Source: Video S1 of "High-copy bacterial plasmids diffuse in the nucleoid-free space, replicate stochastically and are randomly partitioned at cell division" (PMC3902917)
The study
The authors use quantitative fluorescence microscopy in live Escherichia coli to ask where the ColE1-type, high-copy plasmid pJHCMW1 (about 11 kb, originally from Klebsiella pneumoniae) is located, how it behaves over time, when it replicates and how it is passed to daughter cells.

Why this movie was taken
It is a short time-lapse of cells carrying pTT3, a pJHCMW1 derivative with 48 tetO operator copies. The fluorescent repressor TetR-YPet, expressed at a low level from the chromosome, binds these operators, so its signal reports plasmid position. Pictures are 4 s apart; 15 frames span about 56 s. Time-lapses were done on M9-glycerol agarose pads at 30°C with a 100× objective. There is one panel, with no printed clock or scale bar. The caption mentions one cell, but two adjoining rod-shaped outlines are visible. The red and blue display colours are not explained; they are probably a false-colour display of the one plasmid signal. No nucleoid marker is mentioned for this movie.

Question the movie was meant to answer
How does the plasmid signal inside a living cell behave over a scale of seconds?

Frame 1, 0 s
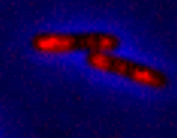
Each of these two adjoining *E. coli* rods holds a population of ColE1-type plasmids, and TetR-YPet bound to the tetO array on pTT3 reports where they are. ColE1-type plasmids replicate with host enzymes, and a plasmid-encoded antisense RNA limits copy number. They carry no known active partition system like the ParA/ParB machinery of many low-copy plasmids, so inheritance is generally thought to be random and to depend on many copies being spread through the cell at division (PMC5573283). Other work has found many high-copy plasmids clustered near the poles (PMC5573283), which may be because the nucleoid is sparse there. The movie asks whether plasmids stay put or move over seconds.

At this moment the plasmids are unevenly distributed. In the upper cell, an extended, lumpy mass fills much of one half, a smaller focus lies near the opposite pole, and the middle is nearly empty. The lower cell has one cluster near the pole beside its neighbour, another set back from the far pole by more than a quarter of the cell's length, and a weak spot near midcell. Each patch probably holds several plasmids too close together to resolve, though unbound TetR-YPet may add diffuse haze. The gaps may be nucleoid-occupied, but no DNA marker tests that. One frame cannot separate anchored clusters from a snapshot of moving plasmids.

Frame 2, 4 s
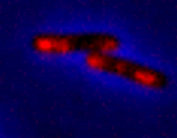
Within 4 s the plasmids have rearranged inside their clusters, but the clusters still occupy the same regions of each cell. In the upper cell, the large lumpy mass has resolved into a compact focus near the pole and a dimmer patch toward midcell. The focus at the opposite end has become fainter and more spread out. In the lower cell, the cluster by the neighbour has shifted poleward by a fraction of a cell width, the far cluster has changed shape, and the weak midcell spot has barely moved. The cell outlines hold still, so this is movement inside the cytoplasm.

Such quick changes are too fast for growth. They are also quicker than copying one plasmid of about 11 kb, which would take roughly 13-20 s at chromosomal fork speeds measured between 27 and 32°C (PMC9385209). They probably reflect local, confined diffusion of several plasmids, which argues against rigidly anchored clusters. The dimming could also come from plasmids leaving the focal plane or from bleaching, so it does not show plasmid loss. The sparse middle of the upper cell has not filled, and no plasmid can be seen crossing it.

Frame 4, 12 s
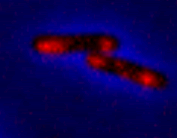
The weak plasmid spot near the lower cell's middle splits in two, so it held at least two units that can move apart. It first sharpens at 8 s. By 12 s two spots of similar brightness lie about 0.7 cell width apart on opposite sides of the long axis, with one displaced toward the far group. The parts may be copies that happened to be close together, or sisters from an earlier replication; the frames cannot tell these apart. Their separation within 4 s shows that plasmids are not held in the middle of this cell. Meanwhile the elongated far cluster condenses around one focus, and the neighbour-side cluster stays near its pole.

In the upper cell, the compact polar focus loosens over these 8 s into a broader mass lying toward one side wall, while the patch nearer midcell fades. At the opposite end, the cluster that had dimmed tightens again into a focus slightly back from the pole. That recovery makes bleaching or plasmid loss a poor explanation for the earlier dimming; movement within the cluster or through the focal plane fits better.

Foci are therefore probably momentary crowdings of mobile plasmids rather than fixed assemblies. The gap in the upper cell remains sparse. Nucleoid crowding could maintain that barrier, though this remains untested here.

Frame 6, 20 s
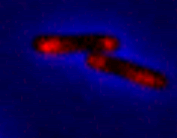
Plasmids from the lower cell's split midcell spot move toward the far group and appear to join it. At 16 s one part forms a continuous bridge to that group while the other lies near the axis at midcell. By 20 s both have gone from the middle, and the far group extends toward midcell as an elongated band. The part that led has covered at least 15% of the cell's length in about 8 s. Free diffusion of a few copies could do this, and no directed transport is needed. Some of the loss could be plasmids leaving the focal plane, and frames 4 s apart cannot prove identity. Signal also enters the far polar cap, so the cap is accessible. The neighbour-side cluster dims and splits into weaker spots, leaving the space between it and the far group nearly empty.

In the upper cell, the brightest part of the large cluster moves nearly half a cell width away from its pole and toward the cell's long axis, then returns poleward and toward the side wall within 8 s, as expected for random motion in a confined space. The opposite cluster stretches across the cell, then tightens into a focus close to its pole.

The middle of the upper cell therefore still looks like a barrier, perhaps nucleoid, whereas plasmids in the lower cell can travel between midcell and one end.

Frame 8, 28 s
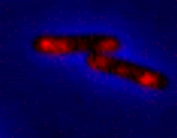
The plasmid clusters keep spreading and regathering, and arrangements seen earlier recur, as expected if mobile copies repeatedly explore the same confined space. In the upper cell, the large cluster first stretches along the side wall toward midcell, then resolves into a compact focus near the pole and a dimmer patch behind it, much as at 4 s. The opposite focus loosens toward midcell.

In the lower cell, a small separate spot stands in the far cap at 24 s. By 28 s the far group has contracted into one bright focus set back from the pole and the cap has emptied, so plasmids probably visit the cap without being held there. A weak spot also reappears near midcell, where there was almost no signal at 20 s, first beside the wall and then closer to the axis, while the neighbour-side cluster spreads and dims. Midcell is thus a place that plasmids leave and enter again within seconds. The new spot may be copies returning from the far group, copies from the neighbour-side cluster, or copies coming back into focus; its origin is unresolved. No end-to-end crossing is visible in either cell.

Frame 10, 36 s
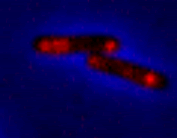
The plasmid groups differ in how tightly they hold together: some keep redistributing while others stay compact. In the upper cell, the bright polar focus gives way to two lobes on opposite sides of the cell axis, which then even out in brightness. The group's midcell-facing edge barely advances, consistent with a confining boundary, perhaps the nucleoid. The opposite group tightens close to its pole and stays there.

In the lower cell, the far focus remains bright and compact throughout, shifting only slightly poleward, with the cap still dark. The neighbour-side group spreads along the wall toward midcell at 32 s and then partly regathers at its pole. The midcell signal weakens as that group reaches toward it, then re-forms about a third of a cell width nearer the far focus. Plasmids near midcell therefore keep shifting along the axis, perhaps with copies added from the neighbour-side group.

That persistent focus qualifies my "momentary crowdings" view: some groups last at least 8 s. Their plasmids may be crowded into a small pocket, joined as multimers, or weakly bridged by YPet self-association; this movie cannot distinguish these. Neither cell shows an end-to-end crossing.

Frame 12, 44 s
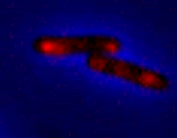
The compact plasmid group in the lower cell loosens, so its tightness was temporary. Its far focus stays tight at 40 s, then broadens and dims by 44 s, as weak signal spreads both toward midcell and back into the polar cap. This makes a permanently fused aggregate less likely, although weak, reversible bridging could still contribute.

The lower cell's midcell patch broadens and swings back toward the neighbour-side group by nearly half a cell width. Its share of the cell's signal rises from about a fifth to a quarter while the far group's share falls, so copies may have passed from one to the other. A sparser zone remains on either side of it. Three plasmid-bearing zones separated by two gaps would fit two segregating nucleoids with plasmids at the poles and between them; without a DNA marker, that is a guess.

In the upper cell, the large group evens out, then gathers within 4 s into a bright focus near the pole, with a tail along the side wall. The opposite group loosens toward midcell and regathers near its pole. Faint haze reaches midcell, perhaps from unbound TetR-YPet or fast-moving plasmids, but no focus crosses.

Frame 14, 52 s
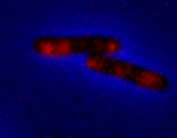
The plasmids keep changing how tightly they crowd together without leaving their regions, so over these 8 s mixing is again local. In the upper cell, the polar focus stays compact for 4 s while its tail becomes a separate patch. The focus then dims as the patch holds its brightness, leaving a broad group that ends abruptly toward midcell. Plasmids probably redistributed within the group, perhaps against a nucleoid edge, though compression may sharpen that boundary. The opposite focus loosens, then regathers at its pole.

In the lower cell, the far group spreads and dims further while its polar cap stays mostly dark. The neighbour-side group instead gathers into a brighter focus at its pole, so uniform bleaching cannot explain these changes. The midcell patch briefly condenses, then broadens, and stays separate from both groups.

No focus has visibly crossed from one end to the other in 52 s, although plasmids from midcell appeared to join the lower cell's far group early on. Single plasmids could still cross unseen, if too dim or too quick for 4 s sampling.

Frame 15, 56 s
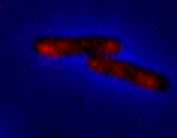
The plasmids end the movie still redistributing within each region, with no sign of settling. In the upper cell, the broad group regathers into a focus toward the pole and side wall, leaving a dimmer patch behind it, an arrangement already seen at 4 and 28 s. Its signal now fades gradually toward midcell, so the abruptness at 52 s was probably exaggerated by compression. The group's midcell-facing limit nevertheless lies close to where it was at 0 s and has never advanced toward the opposite end, which keeps a soft barrier such as the nucleoid plausible. The opposite focus loosens slightly but stays near its pole.

In the lower cell, the far group tightens again around a focus while its cap stays dark. The neighbour-side group spreads and its focus dims, and weak signal partly fills the gap toward midcell, through either mobile plasmids or unbound TetR-YPet.

Over 56 s, the movie supports rapid, reversible motion within broad regions and, in the lower cell, the splitting of a midcell spot and its apparent merging with the far group. It shows no resolved end-to-end crossing, and cannot tell whether nucleoid exclusion or flexible tethering confines the plasmids.

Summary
ColE1-type plasmids have no known active partition system, so their inheritance is thought to depend on many copies being spread through the cell. Here TetR-YPet bound to pTT3 shows the plasmids grouped mainly toward the ends of two *E. coli* rods, each patch probably holding several unresolved copies. At 0 s the upper cell has a large group in one half and a smaller one near the opposite pole. The lower cell has a group toward each end and a weak spot near midcell.

Within 4 s the groups change shape. The clearest single event is in the lower cell: the midcell spot sharpens at 8 s, splits in two by 12 s, bridges to the far group at 16 s and has left midcell by 20 s, apparently joining that group. A midcell spot is back at 24 s. The upper cell's large group alternates between a broad mass and a polar focus with a dimmer patch behind it (4, 28 and 56 s). The lower cell's far focus is compact from 28 to 40 s, loosens by 44 s and regathers by 56 s. Both cells lose just over 40% of their signal, probably from bleaching, but local recoveries show that plasmids or their clusters also move. Confined diffusion, with nucleoid exclusion or flexible tethering, could explain this.

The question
The plasmid signal is mobile over seconds. The signal at the ends shifts, spreads and regathers continuously within broad regions, as in the upper cell at 0, 4 and 12 s, with similar arrangements at 28 and 56 s. A spot can also split and move from midcell toward one end, as in the lower cell from 8 to 20 s. The main end groups nevertheless persist from 0 to 56 s, and no focus visibly crosses from end to end. The movie answers the question clearly for groups, but only partly for individual plasmids. Copies are unresolved, 4 s sampling cannot preserve identity, and focal movement, bleaching and unbound TetR-YPet affect brightness. It does not show what confines the plasmids, and one or two cells cannot establish how general this is.

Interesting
The lower cell's far polar cap stays mostly dark, although signal enters at 20-24 s, with a separate spot at 24 s, and more weakly at 8 and 44 s. Something there, such as a protein aggregate or displaced nucleoid, may partly exclude plasmids. The pattern is fairly clear, the cause speculative. DNA staining and an aggregate marker such as IbpA would test it.

The lower cell's midcell patch empties and refills, reaches toward the far group at 16 s and is nearly joined to the neighbour-side group at 32 and 56 s. It could be a space between segregating nucleoids that serves as a stepping stone between the ends. Movement from midcell to one end is well supported, passage through to the other end is not. Imaging with HU-mCherry, plus photobleaching one end, would test location and exchange.

The upper cell's two ends hold unequal signal throughout, about 60% against 25%. If exchange is slow, daughters could inherit different plasmid numbers. The asymmetry is clear, but signal is not copy number and exchange before division is unknown. Following cells through division, with single-cell copy counting and a recombination-deficient comparison for multimers, would test this.

